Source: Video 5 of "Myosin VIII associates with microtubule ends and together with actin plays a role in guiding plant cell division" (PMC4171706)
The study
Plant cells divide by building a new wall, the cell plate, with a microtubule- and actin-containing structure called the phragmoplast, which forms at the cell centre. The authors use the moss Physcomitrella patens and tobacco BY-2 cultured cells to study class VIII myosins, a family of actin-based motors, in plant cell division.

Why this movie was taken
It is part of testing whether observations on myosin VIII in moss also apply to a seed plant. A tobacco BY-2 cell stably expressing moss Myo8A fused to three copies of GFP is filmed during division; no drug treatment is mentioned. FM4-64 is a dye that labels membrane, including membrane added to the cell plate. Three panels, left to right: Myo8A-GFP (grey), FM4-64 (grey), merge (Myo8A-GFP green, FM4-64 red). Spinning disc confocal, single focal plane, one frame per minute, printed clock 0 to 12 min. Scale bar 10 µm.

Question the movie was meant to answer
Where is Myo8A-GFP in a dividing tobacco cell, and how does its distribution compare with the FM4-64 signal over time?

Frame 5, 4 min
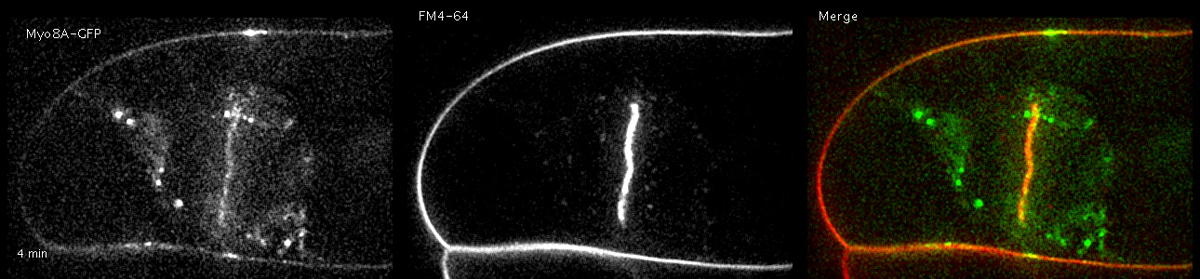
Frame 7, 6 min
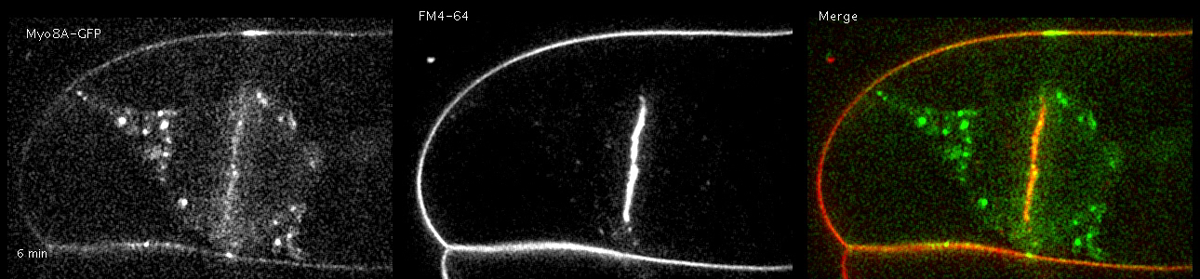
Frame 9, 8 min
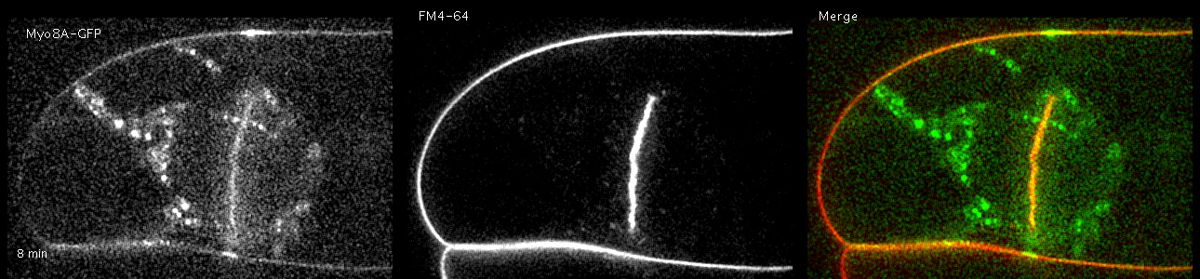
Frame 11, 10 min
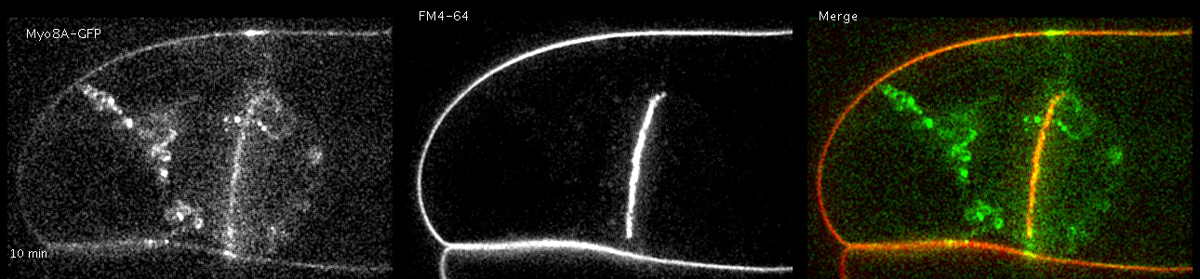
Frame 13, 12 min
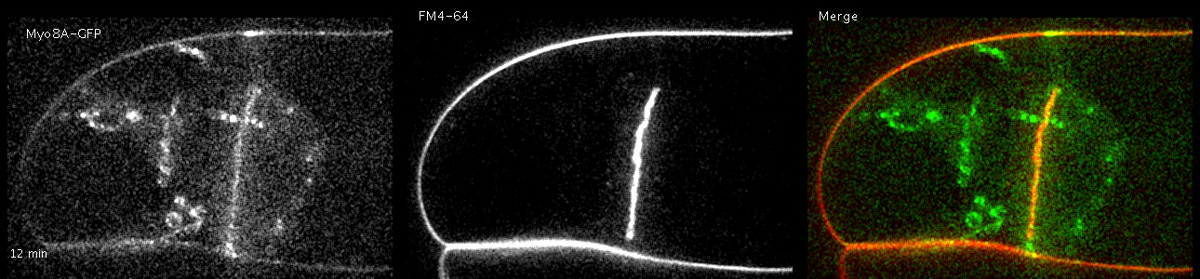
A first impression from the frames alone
A lasting hinge in mid-plate about which the upper half swings. Seen: a notch or kink sits at nearly the same height in the plate from 5 min, sharpens to a clear angle at 8 to 9 min as the upper half turns, then relaxes to a small bump at 10 to 12 min. The bend is therefore in older plate well behind the growing edge, which refines the notes' description of bending at the edges. Inference: the plate may have a mechanically weak seam, so force on one edge rotates half the sheet; or two parts are held by separate phragmoplast or cytoplasmic attachments. A wavy sheet cut by one focal plane could also give a kink.

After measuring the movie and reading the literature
Young plant cell plate bends in its middle
In the one tobacco cell filmed, the half-built dividing wall shifted about 2 micrometres toward its marked attachment line and took on a bend of about 15 degrees in its older middle part, with both halves turning rather than one half swinging on a fixed hinge.

This is one cell in one focal plane. Z-stacks, material marks and cytoskeletal labels, which any mechanical reading needs, are missing, so only the change of shape is shown.

The cell plate does bend in its middle, but not like two boards on a hinge. I traced the FM4-64 plate in every frame after checking that the cell barely drifts and no frame is repeated. At 8 and 9 min on the printed clock the two halves meet at about 15.5°, roughly 9 µm from the upper tip and 13 µm from the lower. The Myo8A-GFP image agrees within 2°. So the reader was right that older plate, far from the rim, changes shape.

The hinge is not supported. The first two frames have a knee of the opposite sign low in the plate, and the feature seen before 7 min is a small S-bump. With the tips left out the knee holds its place for four frames and is 1.5-2.5 µm away just before and after; with the tips included it creeps upward. From 0 to 8 min the upper part turns from 10° to 18° but the lower part turns from 22° to nearly 0°. Against my reading, the single step from 7 to 8 min is mainly a turn of the upper half.

The two cortical bands of Myo8A-GFP mark where the plate should attach. The plate begins 2-4 µm to one side of the line joining them and shifts toward it. The lower edge reaches the line at about 8 min; the upper edge crosses it and overshoots by up to 2 µm. A flexible sheet displaced unequally at its two edges would bend without a weak seam; I put this at about even odds. Homing cannot be the whole cause: the upper half was well aimed before the bend and badly aimed after it. Organelles crowd that edge, but a push is untested. A warped sheet moving through the focal plane is a strong rival, the more so because fine plate shape changes most just when the knee appears.

In moss, a LatB-treated plate develops a mid-plate bend, 1 of 3 movies; a wild-type plate bends by 7-12° nearer one end and then straightens; the null movie was only sampled in its first third, though Figure 7B shows its plate kinked later.

Figure 4D prints this cell without comment on shape and labels matching panels with twice the movie's clock. Wrinkled BY-2 plates after actin drugs are known. What is left is a modest new instance of a deformable plate.

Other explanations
1. A wavy or tilted 3D sheet in one fixed focal plane, so some or all of the swing is z-motion: about 30%. For: single plane, bumps throughout, fine shape correlation drops to 0.48 exactly at frame 8-to-9 when the knee appears. Against: wall and cortical bands stay still; shape otherwise persists between frames (0.64-0.91). Cannot be excluded.

2. A weak seam or hinge: about 8%. For: knee stable within 0.6 µm in frames 9-12 with tips excluded; narrow knee in frames 9, 10, 13; mainly upper rotation from 8 to 9 min. Against: elsewhere in frames 8 and 13, opposite sign in frames 1-2, drifts if tips are included, both halves turn overall. Plate thickness or maturity not measurable (saturation).

3. Local push or separate attachments of the upper half (organelles, strands, phragmoplast): about 10% as the sole cause; may add to the best explanation. For: overshoot, crowding. Against: nothing measured; microtubules and actin unlabelled.

4. Photodamage, dye, or the expressed moss myosin disturbing the plate: about 2%, untested.

5. Drift, repeated frames or splice: rejected.

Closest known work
Nearest, opened: PMC4171706 (source). Same: this cell, guidance to the cortical site, wrinkled/skewed plates after actin loss, kinked moss plates, sinuous plate in the model. Left as new: only the time course of a mid-plate bend and the unequal displacement of the two edges in one undrugged BY-2 cell.

PMC4410512 (review, opened by passages): actin drugs give wrinkled or oblique BY-2 plates. Differs: drug-treated, no time course. The primary papers it cites were not opened, except Higaki 2008.

PMC2490694 (Higaki 2008, opened by word search): BY-2 plate growth with and without actin inhibitor; no bending passage returned.

PMC8825336 (opened by passages): model of plate membrane maturation with a callose-linked spreading force; nanometre scale, not a micrometre bend.

PMC11234383 (opened by passages): maize division-site recruitment and guidance; no such bend in the passages returned.

PMC9072379 (opened by passages): moss spindle motility shifts the division site; earlier stage.

PMC10360171 (word search only, no match).

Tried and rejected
Fixed hinge: place and sign change. Upper half alone rotating: lower half turns more overall, though not in the 8-to-9 step. Simple homing of both edges: upper edge went from well aimed to overshooting. Drift and repeated frames: excluded. First trace ran into the side wall (discarded), replaced by a continuity trace. Plate brightness to seek a seam: abandoned, saturated. Small bumps as material marks: lags of -5 to +7 px, ambiguous, so no rigid-rotation test. Moss tracing is rough: Video 9 frame 480 and Video 10 frame 250 look like segmentation errors, and my sample of Video 10 stopped at frame 490 of 1532.

